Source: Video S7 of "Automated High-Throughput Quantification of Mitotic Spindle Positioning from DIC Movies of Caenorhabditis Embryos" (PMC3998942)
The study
The authors wrote an ImageJ macro that tracks the two centrosomes (spindle poles) during mitosis in one-cell nematode embryos, using DIC movies without fluorescent markers, and compared it with manual tracking in several species and strains.

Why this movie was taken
It is an unprocessed input movie for the tracking macro, from a wild-type Caenorhabditis briggsae embryo (strain JU1018, the reference strain for this species). Single DIC view, 100x objective, no fluorescence or colour. The anterior pole is to the left and the long axis is horizontal. The cytoplasm is filled with refringent yolk granules; structures that exclude them (nuclei, spindle, centrosomes) appear smooth. The embryo was dissected from an adult and mounted on an agarose pad, normally at 23 °C (one JU1018 experiment was at 28 °C; which applies here is not stated). Images were acquired every 0.5 s at 0.129 µm per pixel; many frames in this file repeat. The printed clock runs from 0 to 792 s. No scale bar.

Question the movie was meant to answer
Where are the anterior and posterior centrosomes over time, along the long axis and across it, in a C. briggsae embryo?

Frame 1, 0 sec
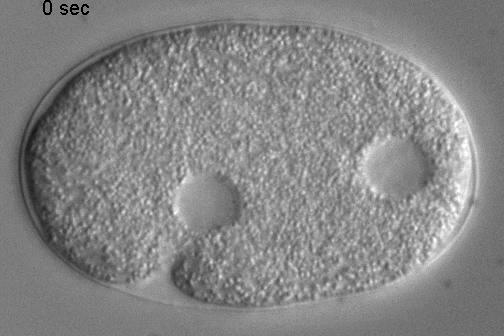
This is a one-cell *C. briggsae* embryo inside its eggshell, in the first cell cycle after fertilisation and before mitosis. It holds two pronuclei, which appear as smooth discs because they exclude yolk granules. The one near the posterior pole is presumably the sperm pronucleus, and the one nearer mid-embryo presumably comes from the oocyte and is already on its way from the anterior.

In the closely related *C. elegans*, the sperm brings in the centrioles, and its centrosomes help polarise the cortex into anterior and posterior PAR domains. The cortex contracts toward the anterior, and microtubules and dynein then draw the pronuclei together. Cortical dynein, anchored by the GPR/LIN-5 complex, later pulls on astral microtubules, rocking the spindle and shifting it posteriorly so that division is unequal. By following both centrosomes, the experiment reads out these forces.

The pronuclei are still far apart, so meeting and spindle assembly lie ahead. A deep cleft beside the oocyte pronucleus, open on only one side in this plane, is most likely the pseudocleavage furrow, a transient actomyosin contraction rather than cytokinesis. Its presence suggests that polarity is being established. Neither centrosome can be distinguished yet; they are probably small and close to the sperm pronucleus.

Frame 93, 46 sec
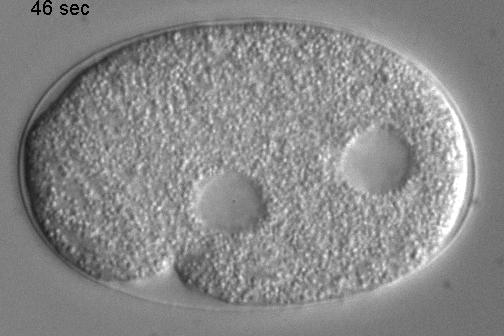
The two pronuclei are drawing together: the gap between their centres shrinks by about a fifth. The oocyte pronucleus moves posteriorly away from the furrow, while the sperm pronucleus leaves the posterior cortex and moves anteriorly by a similar distance, each covering roughly 5% of embryo length without a sudden rush.

In *C. elegans*, dynein on the oocyte pronucleus carries it along microtubules toward the sperm centrosomes, while forces on the asters and cytoplasmic flow can move the sperm pronucleus forward. The same machinery probably acts here, but DIC shows only the movements. The oocyte pronucleus may not yet have strongly engaged the dense aster, since in *C. elegans* it speeds up late in its approach.

The posterior lip of the pseudocleavage furrow has become less bulbous and the cleft slightly shallower, so its contraction may be starting to relax. The cortex now also pulls away from the eggshell near the anterior pole, suggesting that anterior contractility persists. The centrosomes remain indistinct.

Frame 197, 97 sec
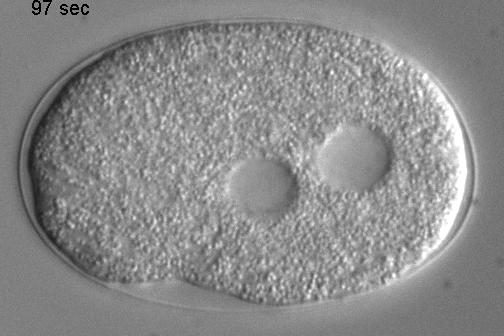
The pronuclei are now close to meeting: the distance between their centres has fallen by more than a third, leaving only a narrow band of yolk-filled cytoplasm. The oocyte pronucleus barely advanced at first, then picked up speed, moving posteriorly and toward the long axis. The sperm pronucleus moved anteriorly more steadily and covered less distance. This modest acceleration fits the oocyte pronucleus being drawn, probably by dynein, into denser microtubules of the sperm asters, but neither motors nor microtubules are visible here.

The cleft opens progressively into a shallow dent without dividing the cell, which supports its identification as a pseudocleavage furrow and confirms the relaxation suspected earlier. The anterior cortex also smooths into a rounder outline, though still slightly detached from the eggshell. Actomyosin contractility is probably subsiding; in *C. elegans* this marks the shift from establishing to maintaining polarity. Both pronuclei remain round and sharply bounded, so there is no sign of envelope breakdown, and the centrosomes still cannot be located confidently.

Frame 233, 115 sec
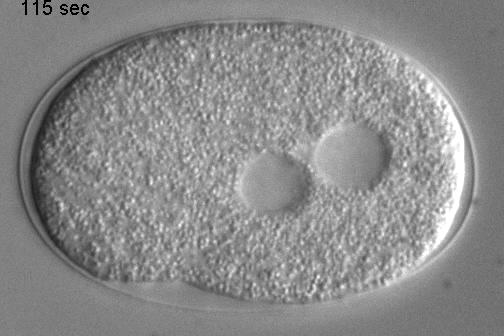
The pronuclei are now almost touching, and the oocyte pronucleus has done nearly all the moving. It hardly shifted for the first several seconds, then advanced posteriorly and slightly toward the long axis by about 2% of embryo length before slowing beside the sperm pronucleus, which stayed almost still. This unequal movement fits dynein drawing the oocyte pronucleus along sperm-aster microtubules, although the motors remain unseen, and the pause suggests that the pull is uneven.

The oocyte pronucleus looks flatter on the side facing its partner. The focal plane changes at about 111 s and again at 115 s, and its outline changes each time, so this may be an off-centre section through a round nucleus rather than an envelope deformed by microtubules or squeezed cytoplasm. The envelope still looks intact. A small patch with few granules appears in the notch between the pronuclei; it may mark one centrosome and its aster, since in *C. elegans* the centrosomes lie near this junction at meeting, but its identity is uncertain. No matching patch is clear on the opposite side.

The pseudocleavage dent persists, with only slight further smoothing.

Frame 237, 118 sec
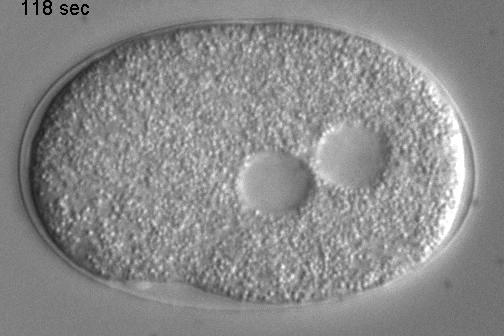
The pronuclei stay almost in contact over these three seconds, with no clear further migration. The oocyte pronucleus abruptly looks wider and rounder while the sperm pronucleus looks slightly smaller, and the yolk-granule texture changes throughout the cell. This is best explained by a shift in focal plane, because real swelling would be gradual and would not alter the whole cytoplasm at once. The oocyte pronucleus is now probably cut nearer its equator, so the two pronuclei seem to lie at somewhat different depths.

The flattening of its facing side goes with the change of plane, so no lasting deformation of its envelope is shown yet. The granule-poor patch in the notch is also less distinct in this plane, so its identification as a centrosome remains unproven. Both pronuclei still exclude yolk granules and keep sharp boundaries, consistent with intact envelopes, and the pseudocleavage dent persists.

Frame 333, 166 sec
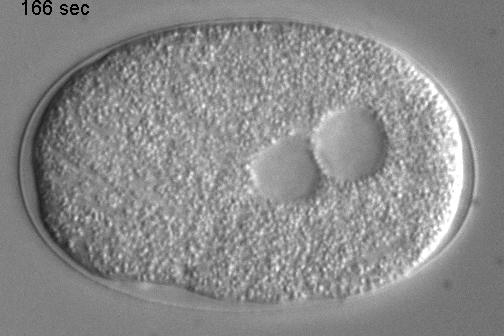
The pronuclei have met. The oocyte pronucleus advances posteriorly by about 2% of embryo length, mostly in the first half of the interval, until the yolk granules between the two are squeezed out and their envelopes abut. The sperm pronucleus barely shifts along the long axis, which supports the oocyte pronucleus being reeled in, probably by dynein. The pair also drifts sideways together, the sperm pronucleus mainly late and away from the long axis. The meeting site stays posterior, so centration has not visibly begun.

The oocyte pronucleus becomes angular and moulds around its rounder partner. Because this persists as contact tightens, it probably reflects real pressing and microtubule pulling on a compliant envelope, though optical sectioning may contribute. The sperm pronucleus looks slightly larger, through growth or a different depth.

The pseudocleavage dent shallows further as contractility subsides. Both pronuclei remain smooth and sharply bounded, with a persisting boundary between them, so their envelopes appear intact. Neither centrosome is distinct; in *C. elegans* they flank this junction.

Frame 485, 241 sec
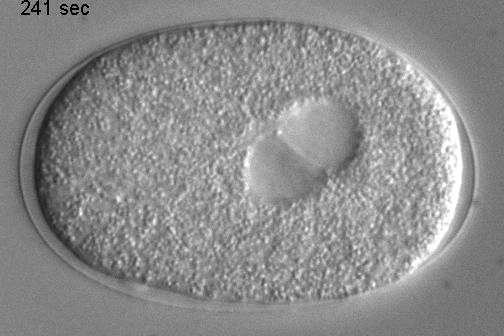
The joined pronuclei begin centring and turning as a pair. Contact first broadens into a long, flat interface as the oocyte pronucleus spreads against its partner. The sperm pronucleus then swings forward by about 7% of embryo length, mostly late and fastest in the last dozen seconds. The oocyte pronucleus barely moves until a small anterior step at the end, so much of the change is pivoting. The interface tilts from nearly transverse to roughly 45° from the long axis.

In *C. elegans* the centrosomes sit at the two ends of this interface, so the tilt probably brings them toward the long axis. Dynein pulling on astral microtubules probably drives both movements; *C. briggsae* nuclei are known to shift further anteriorly in prophase, helped by cortical GPR/LIN-5. A faintly granule-poor notch at the anterior end of the interface could hold one centrosome, but neither is resolved.

The boundary between the pronuclei persists, consistent with intact envelopes, and the pseudocleavage dent has almost vanished.

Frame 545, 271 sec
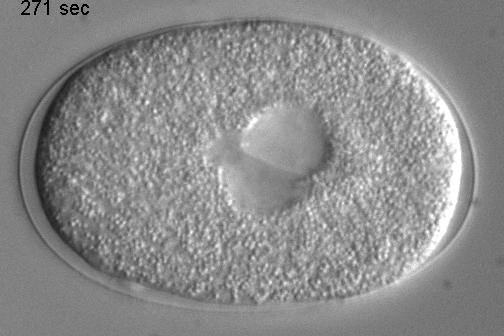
The joined pronuclei keep centring and turning, so the centrosome axis is probably swinging toward the embryo's long axis. The sperm pronucleus moves anteriorly by about 8% of embryo length and the oocyte pronucleus by about 5%, both fairly steadily. The pair now lies near the long axis but still slightly posterior of mid-embryo, and the interface has tilted from roughly 40-45° to about 25° from that axis.

The notch at the anterior end of the interface grows into a distinct patch cleared of yolk granules that travels with the pair. This strengthens its identification as a centrosome and aster, probably maturing and excluding granules as mitosis approaches, although a better focal plane could also reveal it. At the opposite end, the oocyte pronucleus becomes irregular beside a small smooth area, a possible site for the second centrosome.

This coupled movement fits dynein pulling on asters attached to the nuclei. The persistent boundary between the pronuclei suggests their envelopes have not broken down.

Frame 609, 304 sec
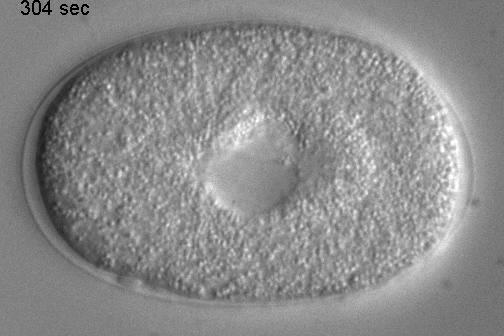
The joined pronuclei have almost finished centring, and the two asters now flank them nearly along the long axis, the arrangement a spindle needs before it assembles. The pair creeps anteriorly by a further 3-4% of embryo length, slower than before, and reaches about mid-embryo.

At the anterior end of the interface, the cleared patch advances with the nuclei and yolk granules line up in rays around it. Microtubules growing from a maturing centrosome probably comb the granules into these rows. At the posterior end, the possible second site develops into a granule-poor zone bordered by an arc of granules, making it a much stronger candidate for the posterior centrosome and aster. Balanced dynein pulling on both asters could explain the slowing, though forces are not visible.

The sperm pronucleus's sudden disappearance beneath granules at the end is a focal change, leaving the oocyte pronucleus in section. Its edge remains sharp, and the boundary between the pronuclei was still visible seconds earlier, so nothing here indicates envelope breakdown.

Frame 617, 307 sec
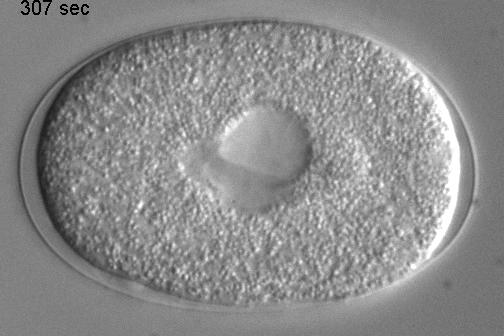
The joined pronuclei hold their place near mid-embryo over these three seconds. The sperm pronucleus returns as a sharp, granule-free disc while the oocyte pronucleus fades to a shaded crescent, and granule texture changes throughout the cell, so this is a focal shift. The two nuclei evidently lie at different depths. The boundary between them is clear again, supporting intact envelopes and confirming that the sperm pronucleus was only out of focus at 304 s.

The anterior aster is now distinct, a cleared patch at the anterior end of the interface with granules rayed around it. The posterior clear zone, still visible a second earlier, fills with granules, leaving only part of its bordering arc. The posterior centrosome is therefore probably not lost but at another depth, so the centrosome axis may be tilted out of the focal plane.

The wider gap between the posterior cortex and eggshell appears along with refocusing, so it is weak evidence for cortical contraction.

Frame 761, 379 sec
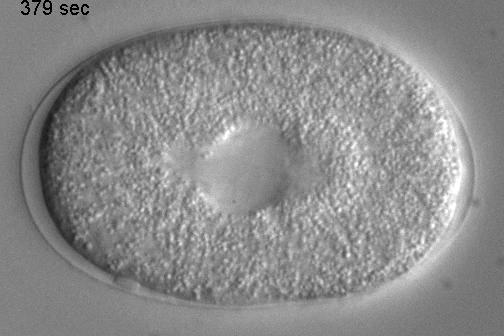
The embryo is entering prometaphase: the pronuclear envelopes are probably breaking down, so maternal and paternal chromosomes can share one spindle. At first both pronuclei are smooth halves with a clear boundary between them. This boundary fades over about half a minute and is lost by the end, leaving one granule-free region. Its outer edge then softens, and it shrinks modestly, mostly in the last two dozen seconds. Refocusing may contribute, but the gradual, persistent loss argues against it being the whole cause. In *C. elegans*, breakdown starts near the centrosomes and the membranes between the pronuclei go later; that order cannot be resolved here.

The anterior aster remains a rayed, cleared patch, while a posterior one emerges against the nucleus, supporting the idea that its centrosome was only at another depth. The earlier granule arc lies farther out, so it probably outlines the aster rather than the centrosome. The two poles now flank the nuclear region nearly along the long axis. The whole complex creeps anteriorly by about 4% of embryo length, to slightly past mid-embryo, with no rocking yet.

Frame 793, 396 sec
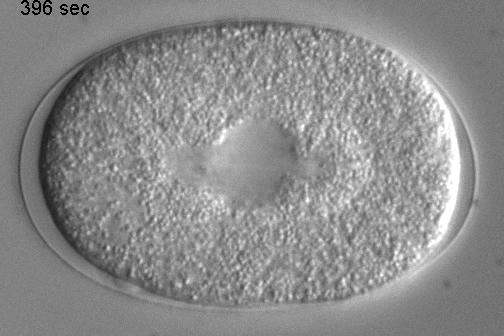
The embryo is moving through prometaphase, and a bipolar spindle is probably assembling where the two pronuclei were. The shared granule-free region keeps shrinking modestly, already before the plane changes, and yolk granules encroach on its edge as envelope remnants hold them out less well. The smaller, less round outline at the very end owes something to refocusing in the last seconds. In that new plane a faint line crosses the region along the long axis. It may be membrane still lying between the pronuclei, which in *C. elegans* persists until about 30 s before anaphase (PMC8956289), or it may be spindle fibres, so full mixing of the two parental compartments is not shown. Microtubules are probably capturing chromosomes inside, but neither is resolved here.

The refocusing brings both poles into view together. The anterior one is a broad cleared patch, and the posterior one a small clear spot ringed by an arc of granules, probably the aster's outer limit. The poles lie almost along the long axis at a nearly unchanged separation, so the spindle is not yet elongating. The anterior creep has stopped; a posterior shift of at most 1-2% of embryo length is too small to call displacement, and no rocking is visible. The wider gap at the posterior cortex appears with the refocusing, so it does not show contraction.

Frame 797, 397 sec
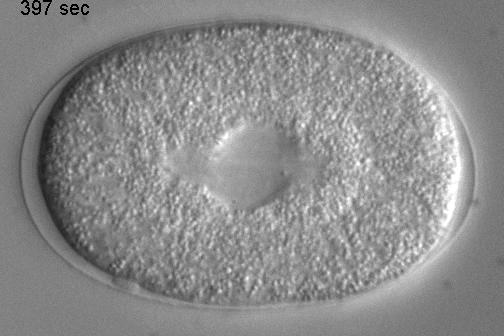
The embryo has not visibly advanced in this single second. Granule texture changes throughout the cell and the posterior cortex loses its crisp edge, so the focal plane has shifted again. The new plane still helps in staging mitosis: the shared granule-free region looks rounder, with a smooth, fairly sharp border on its posterior side, so envelope remnants probably continue to hold yolk granules out around it.

The strong boundary between the pronuclei does not reappear, although the faint line along the long axis remains. The two pronuclei have lost their optical contrast with each other, but that does not prove that they form one compartment. In *C. elegans*, breakdown is likewise gradual, and membrane around and between the parental chromosomes lasts well into mitosis (PMC8956289).

The anterior aster remains a cleared patch at its previous position, while the posterior one becomes fainter, which fits centrosomes lying at slightly different depths. Neither pole shows a shift that could be called spindle displacement or rocking.

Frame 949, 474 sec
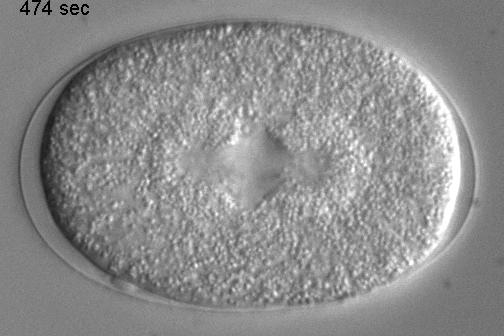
The embryo builds its bipolar spindle, probably moving from prometaphase toward metaphase. The shared nuclear region turns from a near-disc into a diamond: its sides flatten first, then its anterior and posterior ends draw in toward the two asters, while its width across the long axis changes little. Because this change is progressive rather than tied to refocusing, it is good evidence that envelope remnants are yielding and spindle microtubules are reshaping this space. A transverse step in shading also sharpens gradually midway between the poles. Chromosomes are probably gathering across this broad middle, but DIC shading of the diamond's own outline could give a similar step, so no metaphase plate can be identified confidently.

The anterior aster moves inward by about 3% of embryo length while the posterior one stays nearly still, so the poles come slightly closer. In *C. elegans*, the poles can also draw together as the spindle assembles, probably through inward forces once the envelope stops separating them. The arc of granules still bounds the posterior aster, suggesting extensive astral microtubules. The spindle's centre remains near mid-embryo, without clear posterior displacement, rocking or anaphase elongation.

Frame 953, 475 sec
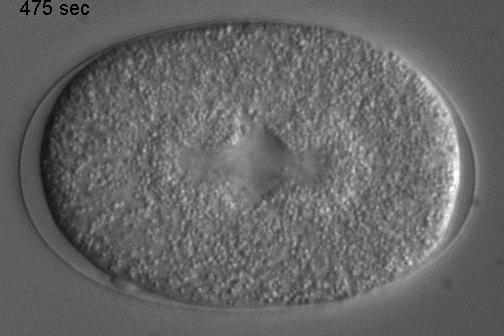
The embryo does not visibly advance in this second, and it is still most likely in late prometaphase or near metaphase. The granule-free region keeps its diamond shape, with its ends pointing at the two asters, and neither pole shifts measurably along or across the long axis. The slight inward movement of the anterior aster seen earlier neither continues nor reverses perceptibly. That fits spindle and cortical forces being roughly balanced for now, although one second is too short to rule out slow movement.

The dimming affects the surroundings outside the eggshell as well as the cell, so it reflects illumination rather than a change in the cytoplasm, and it probably explains why the posterior aster looks fainter. No metaphase plate can be distinguished, and there is no sign of rocking, posterior displacement or anaphase elongation.

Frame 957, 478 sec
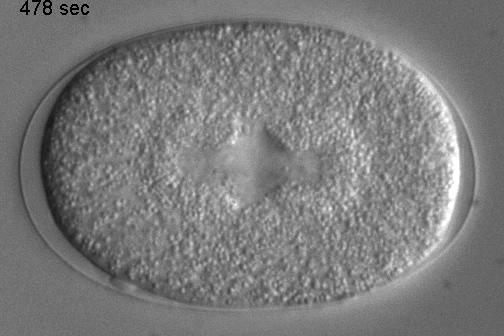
The embryo holds its spindle almost stationary near mid-embryo over these three seconds, probably late in prometaphase or at metaphase. Both asters still flank the diamond-shaped clear region close to the long axis, and neither moves by more than the uncertainty in judging its centre. This extends the apparent balance of forces a little, with no rocking, posterior displacement or anaphase elongation.

The posterior aster reappears as a compact, rounded clearing just behind the diamond, with the broad arc of granules still around it. It returns in place as the brightness recovers and the granule texture shifts slightly, so its earlier faintness was a matter of imaging rather than a weakening aster.

The transverse shading boundary across the middle of the diamond, midway between the poles, persists through the change in brightness without moving. Chromosomes aligned at a metaphase plate would lie there, but DIC shading of a tapering clear space could also produce it, so alignment remains a guess.

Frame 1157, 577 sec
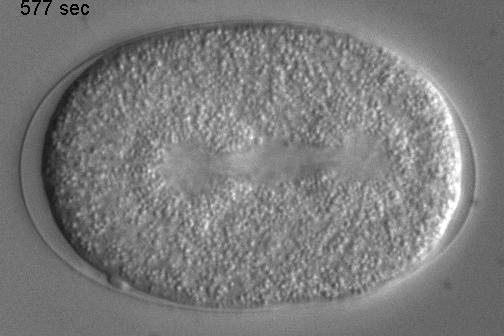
The embryo enters anaphase: its spindle elongates, shifts posteriorly and begins to rock. The poles separate by about two thirds, from some 23% to 37% of embryo length (about 13 to 22 µm). Posterior movement starts gradually around 500 s, before the diamond collapses, and is fastest from about 528 to 560 s, after which the posterior aster almost stops. It covers roughly 12% of embryo length, while the anterior one hardly moves until about 550 s and then steps anteriorly by 3%, leaving the spindle's midpoint about 6% posterior of mid-embryo. Such asymmetry fits stronger posterior pulling by cortical dynein through GPR/LIN-5, as in *C. elegans*, though midzone pushing may help lengthen the spindle.

From about 538 s the poles swing to opposite sides of the long axis, tilting the spindle by about 6° until 560 s. The posterior aster then comes most of the way back by about 567 s and the anterior one by about 576 s. This is the first clear rocking, though not yet a full oscillation.

The diamond narrows to a streaked band as both asters broaden, probably with growing microtubule arrays. Chromosome separation is inferred, and no cleavage furrow is visible.

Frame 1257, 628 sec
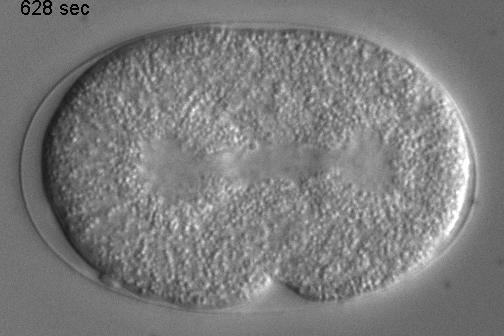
The embryo begins cytokinesis as its spindle finishes anaphase, probably nearing telophase. The cortex flattens and dents by about 594 s, then deepens into a sharp notch roughly a tenth of cell width. This furrow sits level with the spindle's midpoint, slightly posterior of mid-embryo, so the anterior daughter should be larger. Overlapping midzone microtubules and reduced signalling beneath the asters probably focus RhoA-driven actomyosin here. Only one side ingresses clearly, perhaps because the contractile ring closes asymmetrically, as in *C. elegans*.

The poles separate further, from about 37% to 42% of embryo length, now mostly through anterior movement of the anterior aster. Rocking peaks here, with the two asters in antiphase: they lie on opposite sides near 585 s, meet the axis by about 592 s, part again near 600 s and exchange sides by about 612 s, then settle after about 621 s. The largest posterior swing spans about 2.5 µm, some 7% of cell width, in keeping with the reduced oscillations known for *C. briggsae* (PMC5794175). Both asters enlarge their granule-free areas and are broader across the axis than along it, probably under cortical pulling. The posterior cortex also advances toward the eggshell, perhaps as contraction redistributes cytoplasm. Daughter nuclei are not yet visible.

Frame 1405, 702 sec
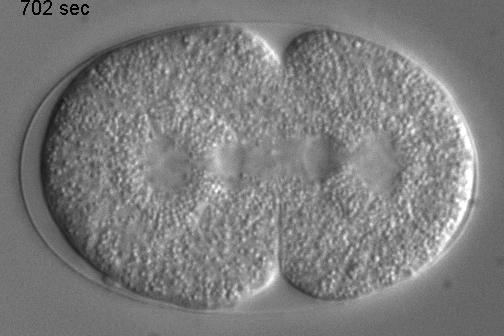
The embryo is partway through cytokinesis while its two daughter nuclei re-form, which places mitosis in telophase. The leading furrow changes from an open notch into two closely apposed membranes that cut about 40% of the way across, to the edge of the spindle midzone. The opposite cortex dents only from about 640-652 s and sharpens into a second furrow after about 664 s. The contractile ring therefore closes off-centre, as in *C. elegans*. Its plane, about 55% of the way from the anterior pole, will give a larger anterior daughter.

Smooth bands at the ends of the midzone, faint at 640 s, grow into lens-shaped discs with curved inner borders. They are probably chromosome sets decondensing inside new envelopes, and they stay about a fifth of embryo length apart.

The poles creep apart to about 46% of embryo length without clear rocking, so cortical pulling is probably weakening or better balanced. Both aster clearings stay broader across the axis than along it, and the posterior one is now slightly the larger. Pulling could do this, as could centrosomes already duplicated and separating, though no pair is resolved.

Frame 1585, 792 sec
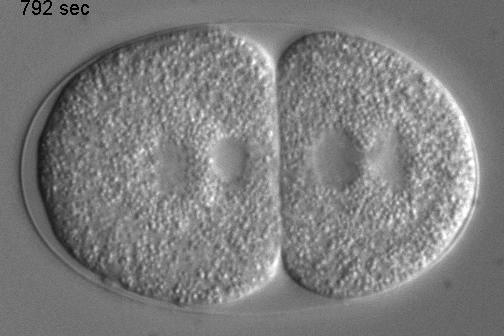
The embryo completes its visible furrowing and becomes two cells, the larger anterior AB and the smaller posterior P1. The lagging furrow now does most of the work: it advances quickly to the midzone by about 747 s, and an apparently continuous membrane crosses the plane by about 762 s. This boundary lies about 55% of the way from the anterior pole, as predicted. Final abscission cannot be judged, since DIC would not resolve a small remaining midbody bridge.

The smooth midzone fills with yolk granules as the membrane closes, probably because its microtubules are compacted and disassembled. Both daughter nuclei round up and enlarge, consistent with import through new envelopes and chromatin decondensation. P1's nucleus looks larger, though a different depth could explain this. It also moves posteriorly by about 4% of embryo length, while AB's barely shifts; dynein may be drawing it toward its centrosomes.

Both aster clearings shrink by roughly a third, and the rays around AB's fade, as mitotic microtubule arrays probably regress. Both are still broader across the axis than along it, with P1's slightly the larger, but duplicated centrosomes remain unresolved.

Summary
This one-cell embryo turns its polarity into an unequal division by positioning its spindle. From 0 to 166 s, a deep pseudocleavage furrow relaxed while the pronuclei met in the posterior half. The joined pair then turned and centred, fastest at about 230-271 s, bringing the asters almost onto the long axis by about 304 s. The boundary between the pronuclei faded by 379 s, though a faint axial line was still detectable near 396 s, and the clear region became a diamond-shaped spindle by 474 s. From about 500 s the spindle shifted posteriorly. It then elongated, fastest at about 528-560 s, and rocked from about 538 to 621 s. A furrow dented by about 594 s, and an apparently continuous membrane separated the larger AB from P1 by about 762 s, while daughter nuclei re-formed.

In *C. elegans*, cortical dynein held by GPR/LIN-5 pulls harder from the posterior. The movements here fit that mechanism, but microtubules, motors and chromosomes were never visible.

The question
Largely yes from about 379 s, but only approximately. Asters show approximate centrosome positions, but the centrosomes themselves are not resolved.

Along the long axis, measured from the anterior eggshell pole, the anterior and posterior asters lie at roughly 35% and 62% at 379 s, and 40% and 63% at 475 s. By 577 s the posterior aster has reached about 75%, with the anterior one near 37%. By 792 s they lie near 33% and 81%. Their separation grows from about 13 µm at 475 s to 22 µm at 577 s and 28 µm at 792 s.

Across the axis, both stay near the midline until about 538 s, then move in antiphase. They lie on opposite sides at about 545-560 s, partly return by 576 s, part again near 585 and 600 s, exchange sides near 612 s and settle after about 621 s. The largest posterior swing is about 2.5 µm, consistent with the reduced oscillations reported for *C. briggsae* (PMC5794175).

Positions before 304 s are inferred, and refocusing blurs one pole at 307 and 397 s. The broad late clearings make positions less precise.

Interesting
1. P1's nucleus looks larger than AB's at 792 s, although P1 is the smaller cell. Earlier re-formation or faster import could explain this, but so could a different section depth. Low confidence. Test with z-stacks of a nuclear-envelope marker and an import reporter, measuring volume over time.

2. Both aster clearings are broader across the axis than along it from about 628 s, and still are at 792 s, when the posterior one is only slightly the larger. In *C. elegans* telophase, microtubule pulling flattens the posterior centrosome while the anterior one stays spherical (PMC13643532). The clearings need not match the centrosomes in shape, so whether *C. briggsae* shares this asymmetry is unknown. Test by imaging a centrosome-matrix protein with tubulin, then reducing GPR.

3. The pseudocleavage furrow at 0 s is deep and open on only one side in this plane, beside the oocyte pronucleus. Actomyosin contractility may be off-centre, or the section may miss a second side. Fairly sure of the one-sided appearance, unsure of true asymmetry. Test with three-dimensional imaging of labelled myosin in many embryos, comparing furrow side with oocyte pronucleus position.

